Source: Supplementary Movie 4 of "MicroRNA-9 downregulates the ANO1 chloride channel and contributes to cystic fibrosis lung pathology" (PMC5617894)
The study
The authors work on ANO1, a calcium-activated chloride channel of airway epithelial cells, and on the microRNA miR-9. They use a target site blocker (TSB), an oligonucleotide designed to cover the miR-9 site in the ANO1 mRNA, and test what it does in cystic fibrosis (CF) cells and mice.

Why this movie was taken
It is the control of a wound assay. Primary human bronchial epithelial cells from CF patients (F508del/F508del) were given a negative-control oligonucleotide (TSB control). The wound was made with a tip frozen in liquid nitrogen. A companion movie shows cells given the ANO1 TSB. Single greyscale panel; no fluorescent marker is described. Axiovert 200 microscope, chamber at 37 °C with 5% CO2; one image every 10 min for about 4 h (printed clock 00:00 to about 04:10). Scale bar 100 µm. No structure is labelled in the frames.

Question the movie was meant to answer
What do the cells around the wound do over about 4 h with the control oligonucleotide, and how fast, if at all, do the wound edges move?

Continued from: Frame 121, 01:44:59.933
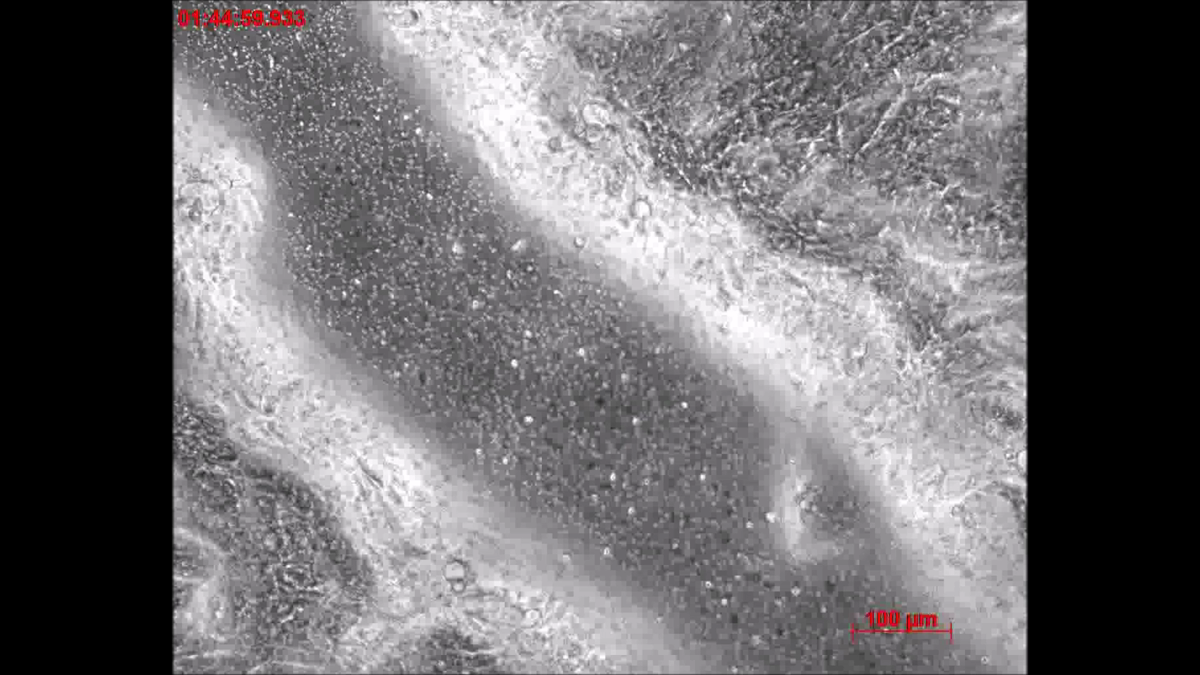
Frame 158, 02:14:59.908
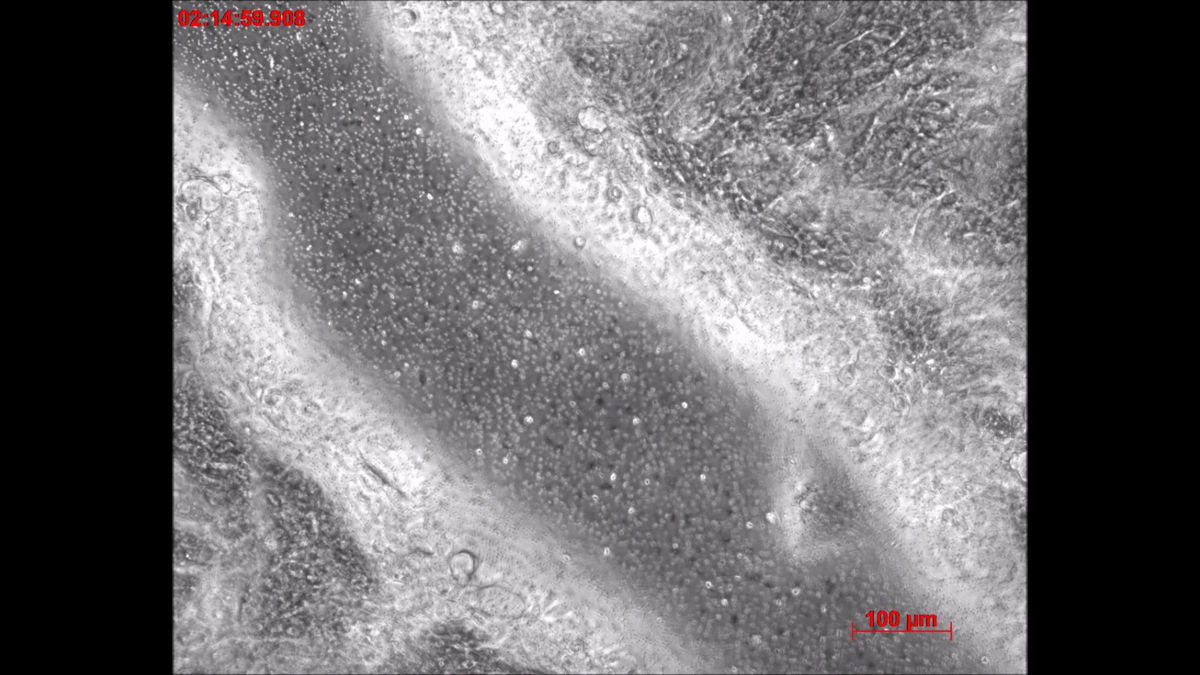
The epithelium continues closing in on the wound from both sides. Over 30 minutes dense tissue on each side moves about 7–8 µm inward; round bodies on the upper margin ride in by about 5 µm and a rimmed body on the opposite margin by about 10 µm, while bodies on the filter stay fixed, which rules out stage drift. This roughly 10–20 µm per hour suits collective crawling and continues the pace of the past hour and more.

The advance is uneven, smallest at the upper end of the upper margin, as expected if some stretches generate more traction or meet less frozen debris. Pulling cells are probably hidden beneath the pale bands, since no lamellipodia show. The lower-left band's inner limit now creeps inward too, by about 5 µm, close to the pace of the tissue, while the opposite limit barely moves at its upper end. The open strip therefore begins to narrow slightly, though it is unclear whether thin cells or only a sloping margin forms that limit.

At least one round body with lost outlines at 01:45 appears to have regained them, so refocusing explains that better than rupture.

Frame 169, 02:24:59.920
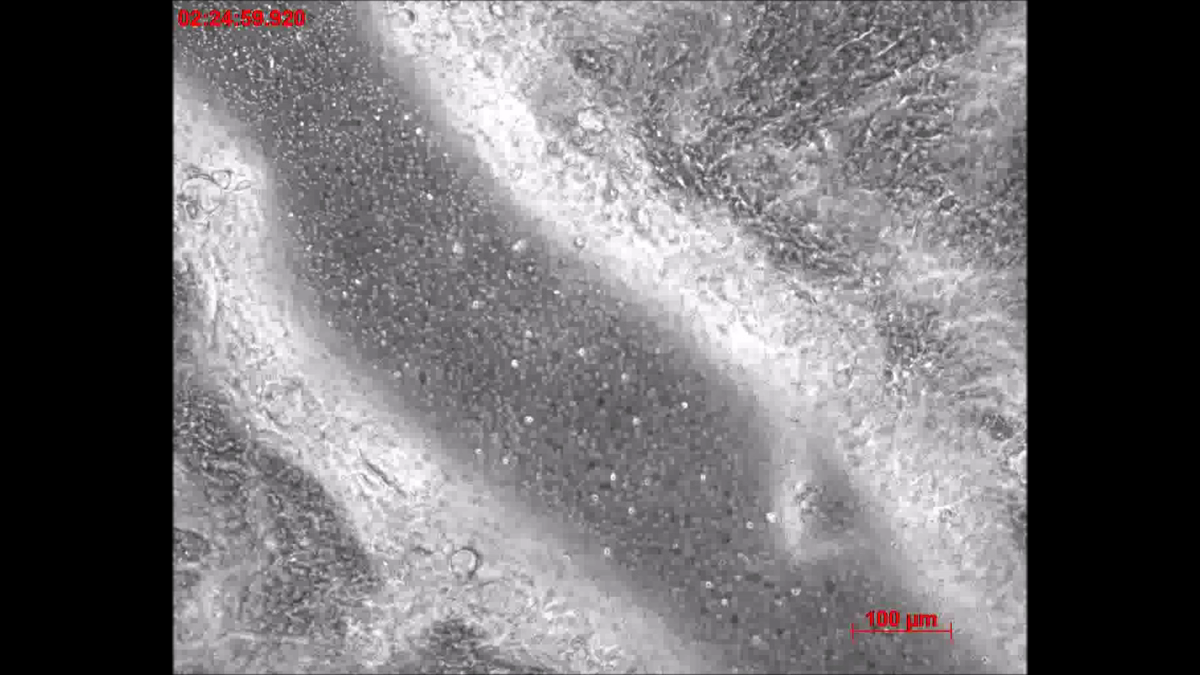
The epithelium keeps creeping inward by about 1–2 µm on each side in these ten minutes. The round bodies riding on both margins and the dense patches behind them shift slightly toward the wound, while bodies on the filter stay fixed. At roughly 8–14 µm per hour this is near the slow end of the earlier range, and the lower-left dense sheet now moves least.

Where small polygonal outlines, probably closely packed cells, can be made out behind the upper margin, they keep their arrangement through the first five minutes. They do not visibly stretch or separate, which suggests that junctions still hold that part of the sheet together and that its movement is cohesive. At the end, some outlines and round bodies seem to vanish, but image compression removes fine detail from filter and tissue alike, so this is not evidence of cells flattening or bursting. No lamellipodia appear on the bare filter.

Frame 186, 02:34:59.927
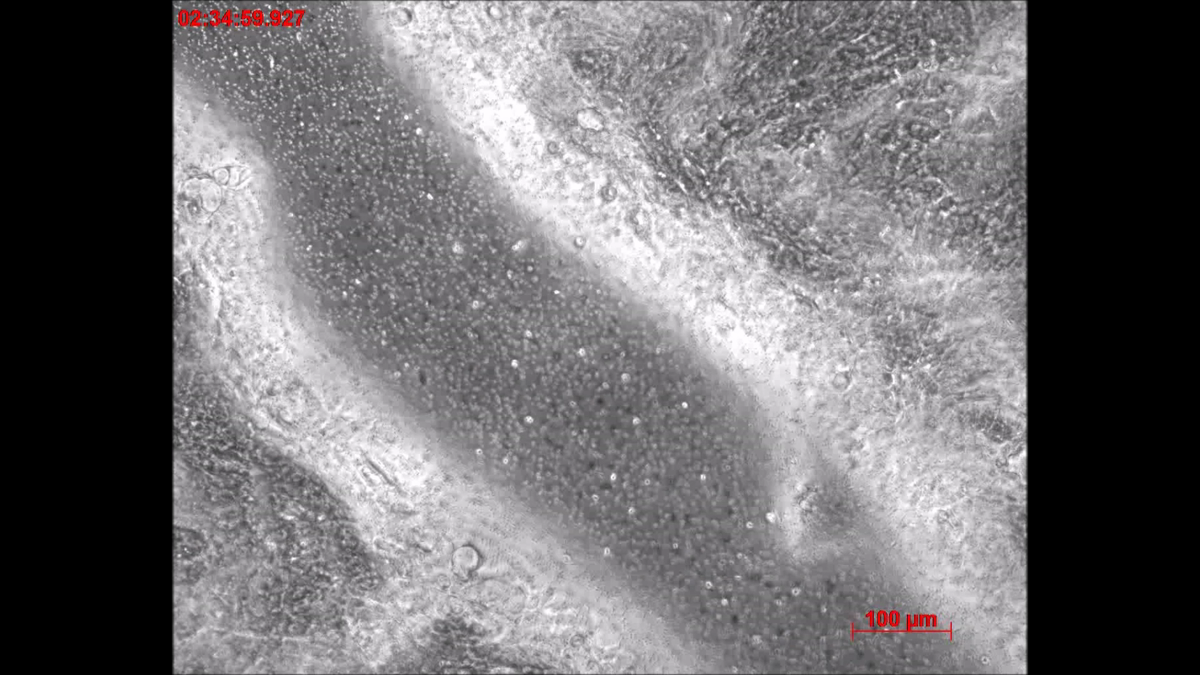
The epithelium gains another 2 µm or so toward the wound on both sides. On the lower-left margin a round body shifts about 3 µm and the slit-like fold nearby about 1–2 µm, with the dense sheet's deeper part moving less, about 1 µm. On the opposite margin, round bodies and the tissue behind them shift about 2 µm, while bodies on the filter stay fixed. Neighbouring landmarks on both margins move in the same inward sense, so slow collective crawling near 12 µm per hour explains this better than local deformation or focus.

Several round bodies and fine tissue texture that seemed lost at 02:25 are visible again in the same places as image compression eases, which confirms that those cells or remnants had not burst or detached. Fine specks also return within the pale bands' inner part, so no thick cell layer has covered the filter there, though very thin lamellae could still escape detection.

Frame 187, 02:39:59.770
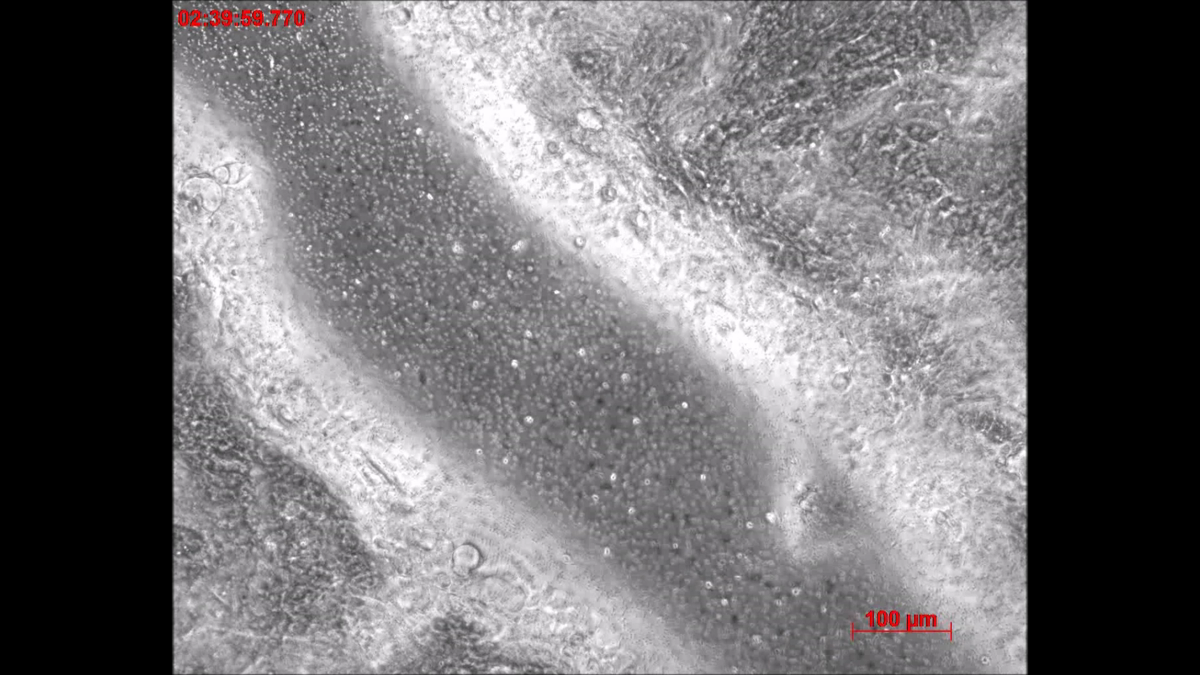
The epithelium moves about 0.5–1 µm inward on both sides in these five minutes, in keeping with slow, continuous crawling at around 10 µm per hour. On the upper margin, a round body in the pale zone, a slit-like fold beside it and bright points deeper in the sheet shift by no more than about 2 µm; on the opposite margin, the round body moves a similarly small amount. So slight a step means little alone, but its direction on each side continues the earlier trend while the filter stays fixed.

Fine texture within the dense sheet rearranges slightly around these landmarks. Surface activity such as ciliary beating or shifting mucus could do this in airway cells, but frames this far apart cannot show it, and compression or a small focus change would look similar. The surviving sheet shows no visible tearing or loosening, which fits intact cohesion, and no lamellipodia appear on the bare filter.

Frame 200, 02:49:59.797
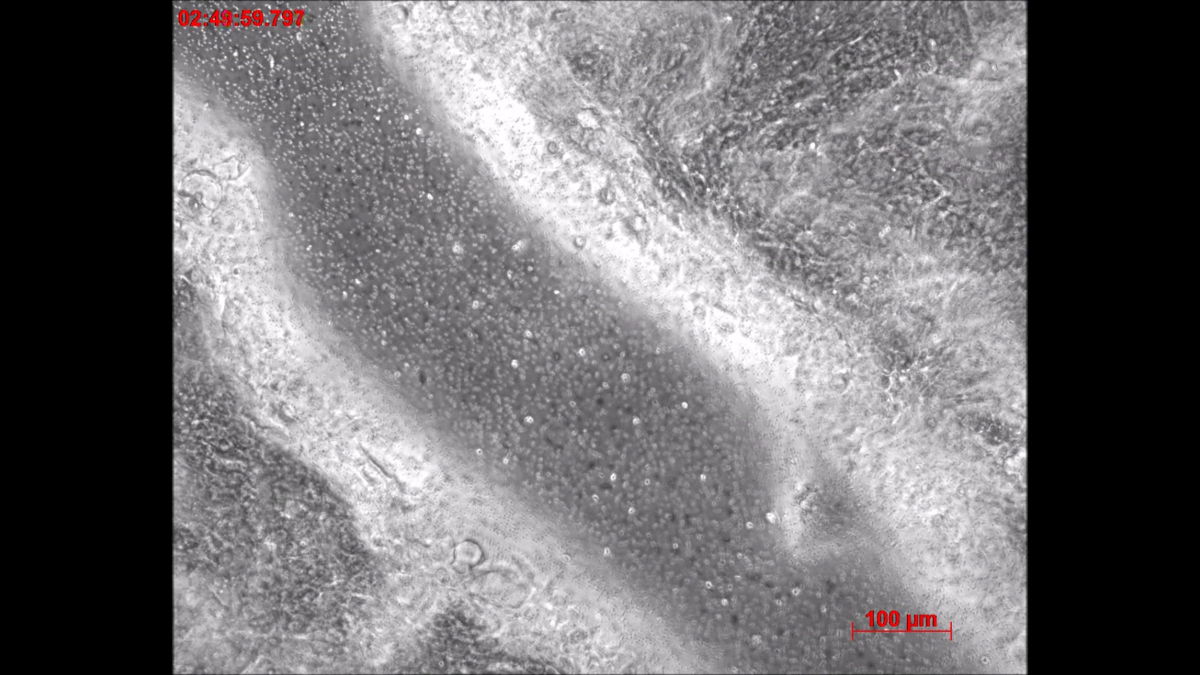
The epithelium makes a small advance on both sides. On the lower-left margin a large round body and the slit-like fold shift by about 2–3 µm, obliquely toward the wound; on the opposite side, bright points and dense patches move inward by about 2–3 µm, while bodies on the filter stay fixed. Because neighbouring landmarks move together on each side, slow, cohesive crawling at roughly 12–18 µm per hour is the likeliest reading. The deeper part of the lower-left sheet moves less than its margin, so that margin may be stretching a little.

On the opposite side, bright outlines enclosing small dark cells become clearer in the dense tissue, mostly in the first five minutes. The filter specks change little, so a large refocus is unlikely; the cells may be changing height or surface shape, or mucus above them may have shifted. A slight focus change or compression remains possible. The outlined cells stay packed, and no lamellipodia appear on bare filter.

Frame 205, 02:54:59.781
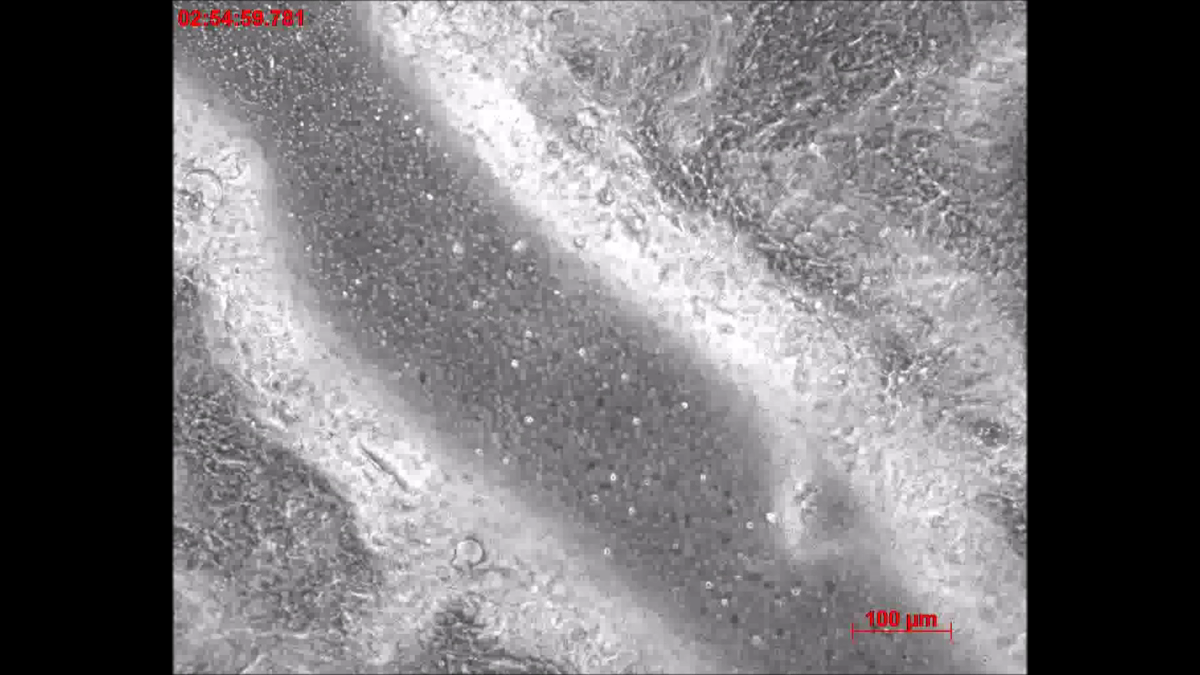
The epithelium creeps inward by about 1 µm on both sides in these five minutes, roughly 10–13 µm per hour, with the deeper lower-left sheet moving least. On the lower-left margin, the large round body and the slit-like fold shift together by this small amount; on the opposite side, bright points in the sheet and the branching bright lines between closely packed cells do the same, while bodies on the filter hold. The slow collective migration continues without visible acceleration.

The branching lines persist in the same arrangement, so these are probably stable cell borders or folds, and the sheet there is neither tearing nor visibly stretching. One small dark patch deeper in the tissue looks rounder, but coarser compression, which also erases pores and a faint round outline beside the large body, makes a real change in cell shape doubtful. No lamellipodia can be seen on the filter, although thin ones would now be especially hard to detect.

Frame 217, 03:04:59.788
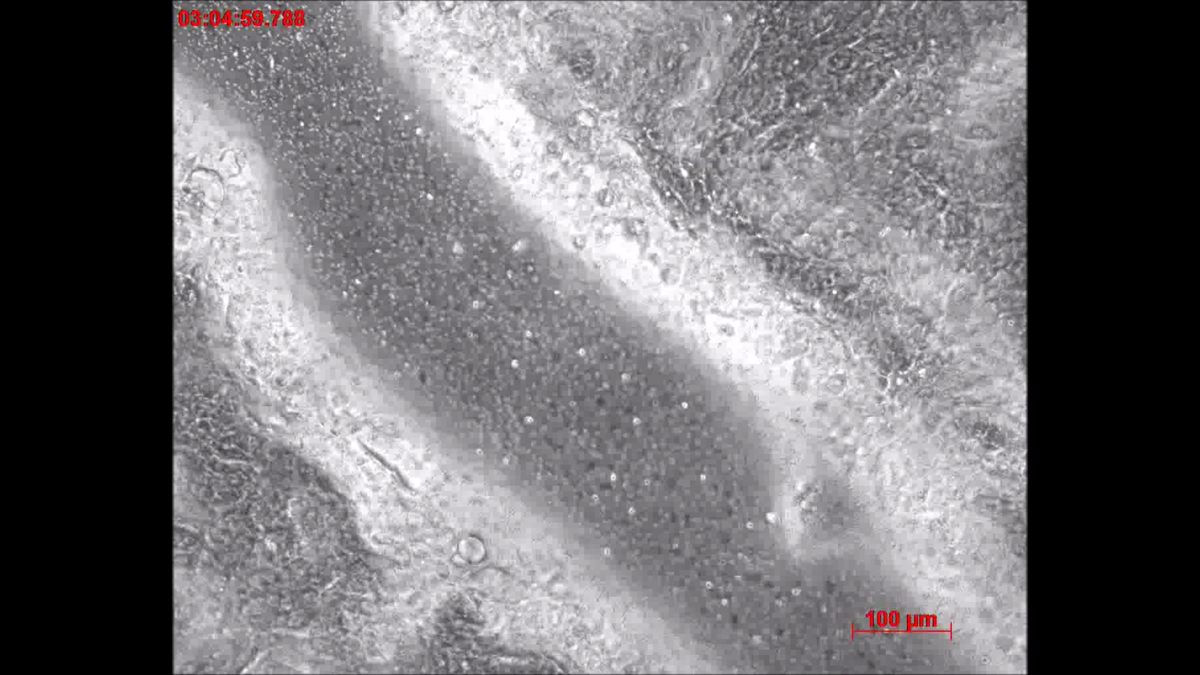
The epithelium creeps forward again on both sides. On the lower-left margin the large round body and the slit-like fold both shift about 3 µm, obliquely toward the wound; on the opposite side, bright points and dense patches among the branching borders move inward by about 2–3 µm, while bodies on the filter stay fixed. Each step is small, but shifts in the same direction have added up to nearly 10 µm on each margin over the last 40 minutes, or roughly 12–15 µm per hour, which favours slow collective crawling over random focus error. The margins' cells are probably pulled from their base. No lamellipodia are visible on the filter, yet the lower-left band's inner limit moves in with the tissue by about 3 µm.

On the opposite side, the branching borders keep their arrangement as they move, so that sheet is cohesive. Rounded outlines between its dense patches lose definition in the second five minutes; mucus or cell surfaces may have shifted, but the same image also regains detail elsewhere as compression eases, so this is uncertain.

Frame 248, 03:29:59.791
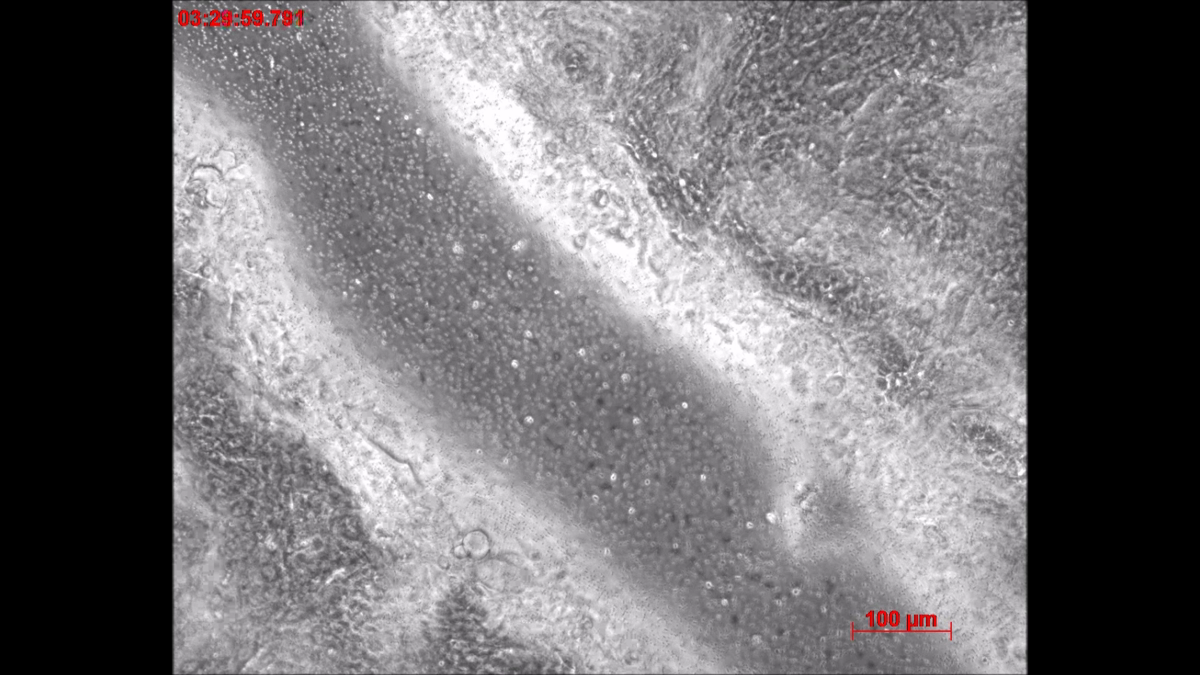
Both sides of the epithelium keep creeping into the wound. Over 25 minutes the slit-like fold on the lower-left margin moves about 10 µm toward the strip and the large round body riding there about 5–6 µm, while bodies on the filter stay fixed. That is roughly 12–24 µm per hour, which strengthens the reading of slow, cohesive crawling, probably driven by hidden basal traction. The dense sheet behind moves less, about 4 µm, so the pale marginal tissue there may be stretching.

The opposite side does not lag: round bodies ride about 4–8 µm inward, and bright points and dark patches deeper in the sheet move by about 8 µm. Tightly packed, cobblestone-like cells become clearer there, a sign that junctions still hold, though refocusing and easing compression probably reveal them.

The lower-left band's inner limit now advances at the pace of the tissue, by about 6–9 µm, and the opposite limit by 1–6 µm, least at its upper end, so the open strip narrows to about 200 µm. No lamellipodia show on bare filter, so whether thin cells lie at that diffuse limit remains open.

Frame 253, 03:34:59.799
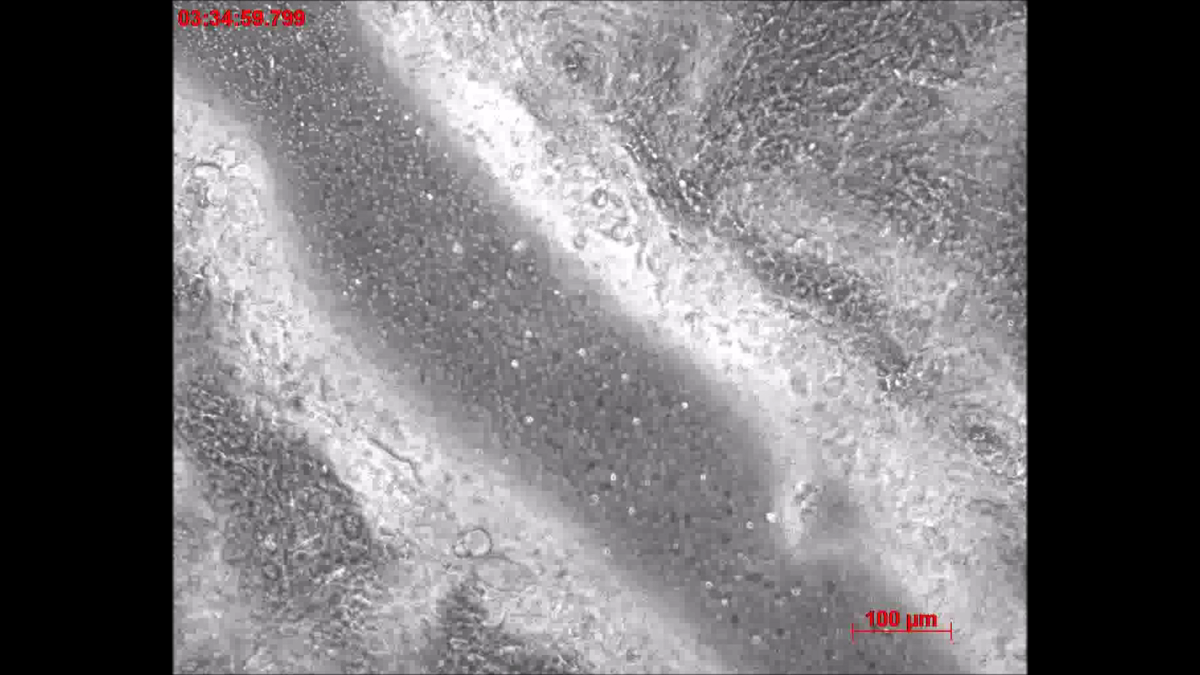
The epithelium advances about 1 µm on both sides in these five minutes, or roughly 11–14 µm per hour. The large round body riding on the lower-left margin and the slit-like fold farther along it shift by 1–2 µm toward the wound, tissue on the opposite side by about the same, and bodies on the filter not at all. Slow collective crawling therefore continues without speeding up. Neither the marginal tissue nor the fold visibly tears, which suggests that this border remains cohesive.

Within the dense sheet, rounded outlines and a bright streak keep their arrangement while the fine texture between them changes. Apical surfaces or mucus may be moving, but coarse compression also erases pores from the filter, so neither this nor the softer rim of the small body beside the large one shows that cells have changed. No lamellipodia can be seen on the filter, although thin ones would be hidden at this image quality.

